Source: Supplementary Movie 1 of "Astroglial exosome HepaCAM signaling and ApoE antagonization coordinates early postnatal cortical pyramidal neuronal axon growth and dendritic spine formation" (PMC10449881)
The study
The authors isolate exosomes (small secreted vesicles) from medium conditioned by cultured mouse astrocytes, and test whether and how these influence the axons and other properties of cortical neurons in culture and in mice.

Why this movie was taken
It is the control of a pair. It shows primary cortical neurons from embryonic day 14-16 mouse brains that received no exosomes; the companion movie shows neurons given 1 µg of astrocyte exosomes, with imaging begun 24 h after the addition. The view is a single greyscale panel that looks like transmitted light, with no fluorescent marker visible, so axons and dendrites are not told apart by a label. Cultures were kept at 37 °C and 5% CO2 and imaged with a 10x objective every 3 min for 8 h (161 frames). The clock at top left gives date and time, from 6:44:13 PM to 2:44:12 AM. There is no scale bar, and the pixel size is not stated.

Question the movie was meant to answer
How do the processes of untreated cortical neurons behave over 8 h, as a baseline for comparison with exosome-treated neurons?

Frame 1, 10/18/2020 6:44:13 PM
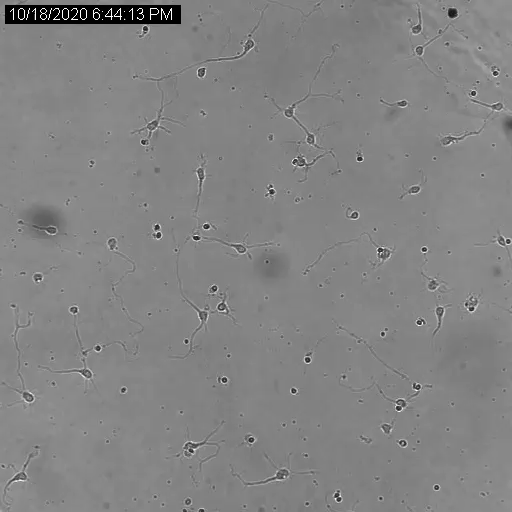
These are cortical neurons taken from embryonic mouse brain, dissociated and plated, so each must rebuild its polarity without the tissue around it. In such cultures a neuron first puts out several short, similar neurites that lengthen and shorten in turn, then one outgrows the rest and becomes the axon (described for hippocampal neurons, PMC6491837). Microtubules and membrane delivered from the soma support elongation, while actin in the growth cone drives probing and steering, and adhesion to the substrate turns that push into advance. Process length therefore reflects a running balance of extension, pausing and retraction, and this untreated culture sets that balance before astrocyte exosomes are tested.

The population is now in early polarization. Many somata carry one process several cell bodies long plus a few short ones, as in the cell whose long, winding process runs far from its rounded soma; these long processes are probably axons, though no marker confirms it. Other neurons have only short neurites radiating from the soma, so the cells are not synchronized. Some processes branch or end in small swellings or splayed tips, probably growth cones. Neurons are sparse, with only a few apparent contacts and no dense network, so most tips face open substrate. The small, round, process-free bodies among them are probably dead or dying cells and debris, common after dissociation. One frame cannot say which tips are growing, and compression smooths away the finest neurites here, so an apparently bare stretch may hold one.

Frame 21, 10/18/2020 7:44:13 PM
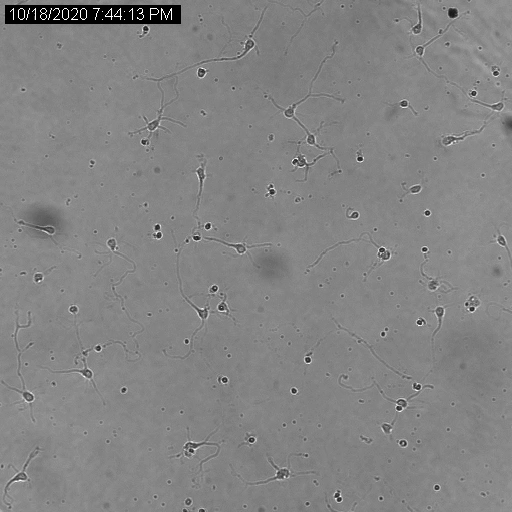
Neurites in this untreated culture are extending and retracting at the same time, so growth is a matter of single tips and not of the whole population. The clearest gain is a neuron near the centre, whose stubby lower right process roughly doubles its reach. Near the upper right edge a neuron sends a short side process outward by about two soma widths, and a neuron near the bottom carries an upper branch sideways to a small round body. A small bipolar cell at upper right grows a new process from the pole opposite its long one within about half an hour; the older process thins but stays in place. Against these gains, one clustered neuron near the bottom and one at the right edge let a fine neurite fade. Several other hair-thin neurites become visible only as the picture sharpens, so they are not counted as growth.

A new process beside a thinning older one fits unsettled polarity, with neurites probably competing for microtubules and membrane. Most long, presumptive axons, including the winding one and the arched one, keep nearly the same course and reach, so their shafts appear stabilized, probably by bundled microtubules and adhesion. A round body that drifts away without changing shape is probably a detached dead cell, not a migrating neuron.

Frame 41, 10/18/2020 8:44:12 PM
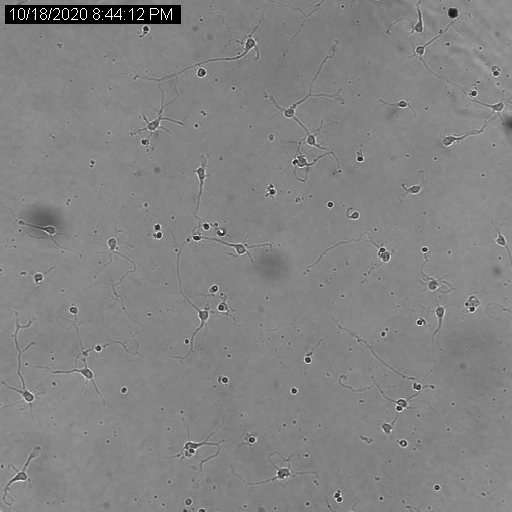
Exploration continues mainly among short neurites, while most long shafts keep their course, so the net gain in this untreated culture remains small. One neuron near the upper right edge is the exception: its side process advances steadily by about two soma widths and begins to curve, which suggests sustained growth at that tip. The small bipolar cell below it thickens its older process again while the newer one thins, consistent with neurites competing for microtubules and membrane, though neither is labelled. The right-edge neuron rebuilds the sideways process that had faded.

Losses run alongside. The neuron with an arm lying across open substrate shortens its downward branch. A neuron near the bottom withdraws an upper branch from a round body, which stays put, so the branch had probably adhered only weakly; the branch beside it on the same soma bends across to meet it. The arched, presumptive axon is nearly unchanged, supporting the idea of a stabilized shaft.

Two round bodies drift in. One settles for a time on open substrate and the other is still travelling past the central cells, so both are probably detached dead cells or debris.

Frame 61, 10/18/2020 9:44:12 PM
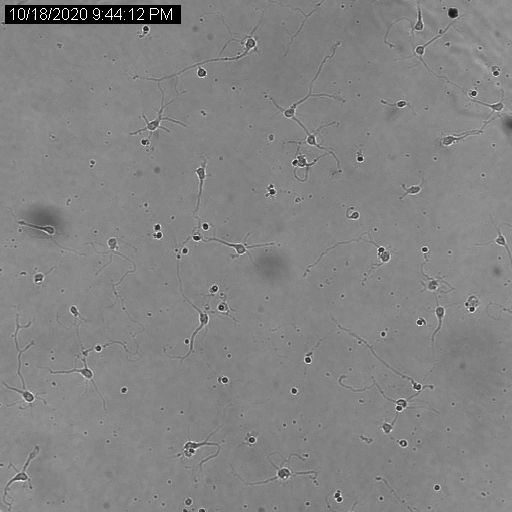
Neurites in this untreated culture keep being remodelled, mostly at tips and short branches, and some of that remodelling is driven from the soma outward. On the right, two neurons send a local thickening along an existing thin process: one travels down a downward process, the other runs to the tip of the right-edge neuron's sideways process in about 25 minutes. In cultured hippocampal neurons such growth-cone-like waves carry actin to the tip and are linked to net outgrowth (PMC5372798); here actin is unlabelled, so the match is by shape and motion only.

The neuron near the upper left edge loses its short lower process while a curved one on the other side of its soma extends. The clustered neuron near the bottom lengthens its upper right process as its upper left one fades. Other gains have no obvious loss: near the upper right edge the curved process reaches farther and turns inward, and along the lower edge a process from an unseen soma grows in over about an hour until it meets a particle that had been lying there. At lower left, a rounded soma becomes elongated and gains a short process, so this rounded cell is still active. Below the centre, a soma shifts by nearly its own width toward its lower process, probably a short translocation pulled along that process.

The round body that had been resting on open substrate is swept past the central cells.

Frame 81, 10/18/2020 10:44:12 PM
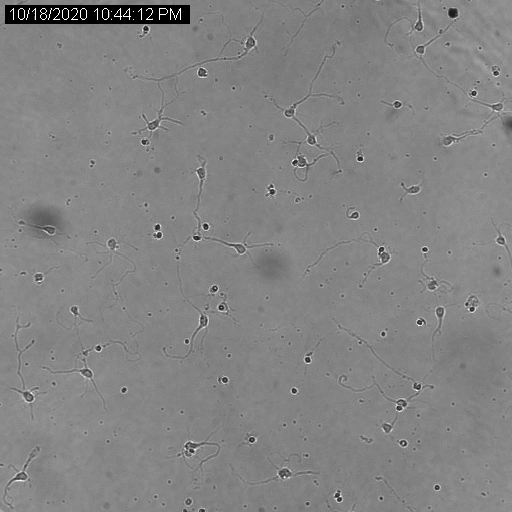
The neurons are still sampling at their tips while most long shafts hold their course, so this untreated culture keeps remodelling without a clear surge of growth. Near the upper right edge, the curved process that had been advancing now stalls: its tip probes forward and slips back by about a soma width, with no net gain toward the neighbouring soma, so its growth cone is active but gains no lasting purchase. At lower left, the short process of the newly elongated soma lengthens to a few soma widths. Another lower-left neuron sends out a downward neurite and its lower right one fades, another change in where growth is directed. The long process of the upper-left neuron gains a little reach with a more spread tip, so even a largely stabilized presumptive axon keeps an active growth cone. The clustered neuron near the bottom draws in part of an upper branch, probably as its actin and adhesions fail.

The right-edge neuron sends a second thickening along its sideways process, ending in a swollen tip, so these wave-like deliveries recur.

A round body leaves the central cells and sweeps past several neurons within about half an hour without changing shape, much too fast for neuronal migration and consistent with medium carrying a loose dead cell.

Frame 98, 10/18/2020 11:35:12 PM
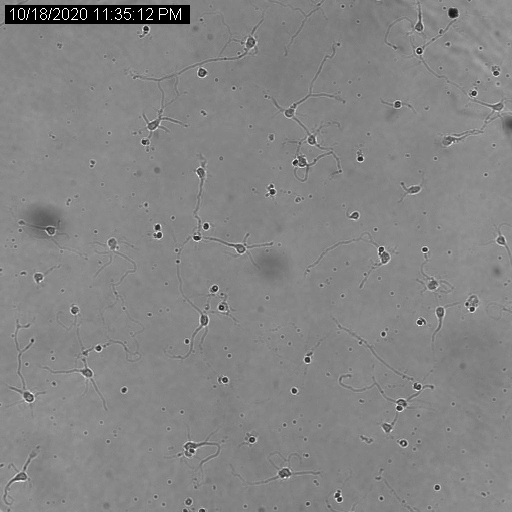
A neuron near the upper right edge probably begins to degenerate in this untreated culture while tips around it keep trading advance for withdrawal. Its soma loses about 40% of its visible area, most of it within roughly 20 minutes around 11 PM, and becomes small and round; its upper process thins and turns beaded. Shrinkage in place with no loose body arriving argues against debris lying over it, though lost adhesion is possible and no death marker is present. The curved process of the neuron above neither retreats nor turns away: it still probes, and by the end has gained slightly toward the shrinking soma.

Elsewhere, the right-edge neuron loses most of its sideways process late in the interval, probably as actin and adhesions at the tip give way. The elongated soma at lower left rounds up and its short process collapses over about half an hour, another reversible excursion. Growth resumes at two quiet tips. The process at the lower edge sends a fine sprout beyond the particle it had reached, and a neuron at the left edge begins to extend its thin lower right process. The arched process and most long shafts still hold, so remodelling remains mostly distal.

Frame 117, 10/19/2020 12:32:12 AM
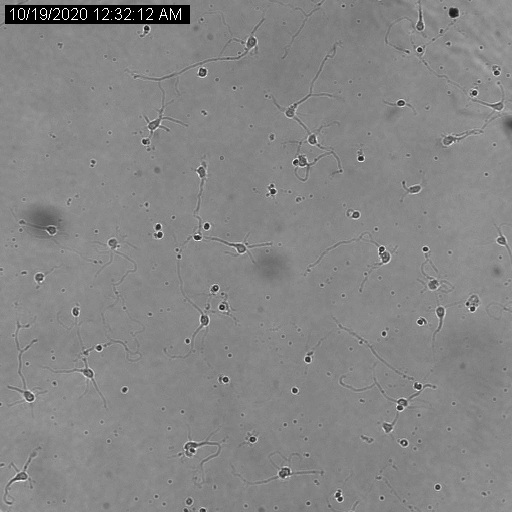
Several tips advance together in this untreated culture, showing that growth cones can pause for long periods and then resume. Near the upper right edge, the curved process ends its stall and gains about two soma widths, coming up beside the shrunken neighbouring soma; guidance or chance could explain the course. That neighbour's upper process looks thinner and more broken into beads, strengthening the case for degeneration, though no death marker confirms it.

At the left edge, a thin process extends by about two soma widths toward the side branch of the winding-process neuron and nearly reaches it. Near the lower edge, the sprout beyond the particle lengthens into a fine, arching extension, probably led by actin protrusion before microtubules consolidate it. On the right, a neuron gains a second thin process beside the one reaching a round body, and the neuron below it sends another thickening down its faint downward process. The right-edge neuron has not replaced its lost sideways process.

A small, hooked cell rounds up as its short process curls into a loop, which could be retraction or blebbing. Most long shafts stay stable.

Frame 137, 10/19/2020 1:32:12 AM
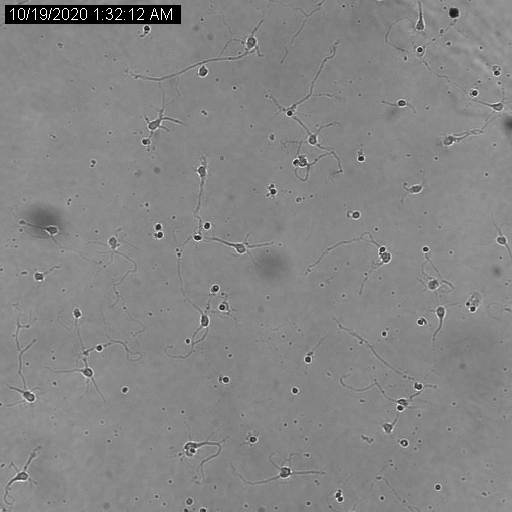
A neuron at upper centre probably starts to die in this untreated culture, while its neighbours keep remodelling. Its soma is broad and attached for the first 20 minutes or so, then rounds up and shrinks over about half an hour to a small, dark, bright-rimmed body with some 40% less visible area. Its side branch thins and breaks into beads, while its long process still holds its course and is only becoming uneven. The soma shrinks gradually with no loose body arriving, which fits condensation; there is no death marker, though, and in stressed neuronal cell lines shrinkage can still be reversed (PMC10329692).

Growth continues elsewhere. The curved process at upper right passes close by its shrunken neighbour, then its tip turns back on itself instead of stopping there, so that soma is not holding it. The left-edge neuron's process reaches the side branch of the winding-process neuron, a contact that cannot be called a synapse. Below centre, a side process thickens, bends and meets the same cell's lower process. The neuron on the right carries its second thin process farther out. The upper-left neuron lengthens a short stub. Most other long shafts stay stable, so the change is one cell's fate, not a culture-wide collapse.

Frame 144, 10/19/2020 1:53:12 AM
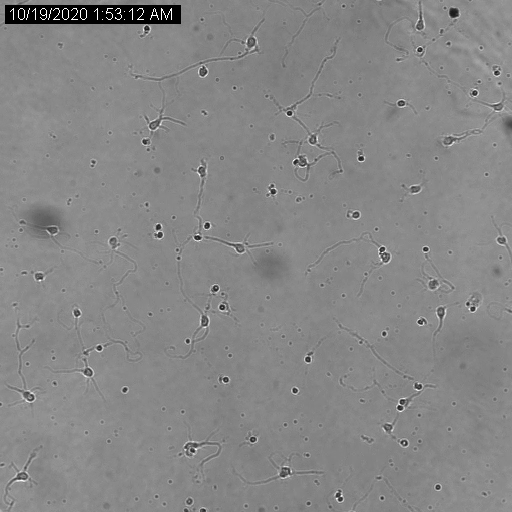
Another neuron probably starts to degenerate, while tips elsewhere in this untreated culture keep remodelling. At lower right, the soma beside a round body was elongated and attached and shrinks by about a third within some 10 minutes, becoming round and bright-rimmed. Its arching process has thinned and become beaded, and a faint side process fades. Cytoskeletal breakdown would explain soma and neurite changing together, but lost adhesion is possible and no death marker is present. The suspected dying neuron at upper centre keeps its long process, which is growing more beaded, so neurite breakdown there is under way but incomplete.

Growth is just as local. The curved process at upper right now runs back away from its shrunken neighbour. A process entering from the top edge, long stationary, advances by nearly a soma width. The neuron above the lower-right cell sends another thickening along its faint downward process, which had been there throughout; this is wave-like movement of material, not regrowth. The right-edge neuron rebuilds a thin sideways process along the path of the one it lost. At far left, a small round cell shortens its neurite. Most long shafts hold.

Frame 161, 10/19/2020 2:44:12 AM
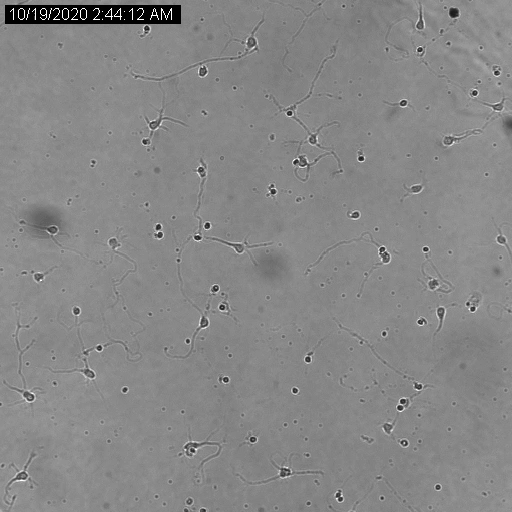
Some tips in this untreated culture are still growing as imaging ends, while degeneration stays confined to a few cells. The curved process at upper right lengthens by another two to three soma widths, looping back away from its shrunken neighbour, and the process entering from the top edge bends and advances by about a soma width. The small far-left cell lengthens its neurite again, and the clustered neuron near the bottom sends a fine extension upward. The neuron below centre loses a contact: its side process slides up along the lower process, lets go and pulls back to a short stub with a swollen tip, so the join was a brief adhesion between sister neurites.

At lower right, the arching process is now reduced to scattered beads and segments, which strengthens the case for neurite fragmentation, though no death marker is present. The suspected dying neuron at upper centre still keeps its long process, but that shaft has become beaded along its length, so its neurites are following the soma with a delay. At left of centre, another soma rounds into two dark lobes while its processes persist, a possible early sign of degeneration. Most other long, presumptive axons persist, giving a baseline of stable shafts, reversible tip activity and sustained elongation in only a few processes.

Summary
Dissociated embryonic cortical neurons rebuild their polarity by extending several neurites. In this stage generally, microtubules and membrane supply support elongation, while actin and adhesion govern the tips. At 6:44 PM many neurons already had one long process, probably an axon, plus shorter neurites. Through the night most long shafts, such as the arched one, kept their course while tips and side branches were remodelled: the right-edge neuron's sideways process was lost by about 11:45 PM and rebuilt by 1:53 AM, and a lower-left cell grew and lost a short process between 9:44 and 11:35 PM. A few processes grew on. The curved process at upper right went from a stub to more than ten soma widths, with a stall from about 9:30 to 11:15 PM, and a left-edge process reached a neighbour's branch around 1 AM. Thickenings repeatedly travelled outward along thin processes, resembling the actin waves of hippocampal neurons. A few cells probably degenerated: the curved process's neighbour shrank around 11 PM, an upper-centre soma between 12:50 and 1:30 AM, and a lower-right soma at about 1:40 AM, whose arching process was in fragments by 2:44 AM.

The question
The movie answers it partly. Untreated neurons remodel neurites over minutes to hours, with extension, bending, withdrawal and regrowth at tips, while most long shafts stay in place. Comparing 6:44 PM with 2:44 AM shows mostly stable shafts, sustained elongation in a handful of processes, fastest at about two to three soma widths per hour, and a few degenerating cells. Growth is episodic: tips stall for an hour or more and then resume, so short windows would misjudge rates. This is a baseline from one field: only a few tips could be followed, scale is absent, axons are unlabelled, and death is unconfirmed. It cannot show what exosomes do; that needs the companion movie and replicate measurements. The companion's clock runs from 9:11 AM to 5:11 PM the same day, so the pair was imaged hours apart, and culture age should be checked before rates are compared.

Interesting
First, soma and neurite breakdown were differently timed. The upper-centre soma condensed by 1:32 AM and its side branch beaded early, but its long process was merely beaded at 2:44 AM, whereas the lower-right cell's arching process fragmented within about an hour of its soma shrinking. This could reflect different death programmes, process calibre or only different stages. Confidence is moderate for the difference, low for its cause. Caspase and membrane-integrity reporters with longer imaging would test it, and unimaged controls would check for phototoxicity.

Second, outward-moving thickenings ran along several thin processes, reaching one tip in about 25 minutes and recurring within the hour. In hippocampal neurons similar waves carry actin and are linked to net tip growth (PMC5372798). I am confident of the movement, not of its content or effect. An F-actin reporter, with tips tracked before and after each arrival, would test whether waves drive growth here and whether exosomes change their rate.

Third, the curved upper-right process stalled near a neighbour, resumed as that cell shrank, passed close beside it and turned back. This could be contact sensing, repulsion or chance. I am confident of the path, not of guidance. Many tracked tips, compared with simulated random paths, would test it.

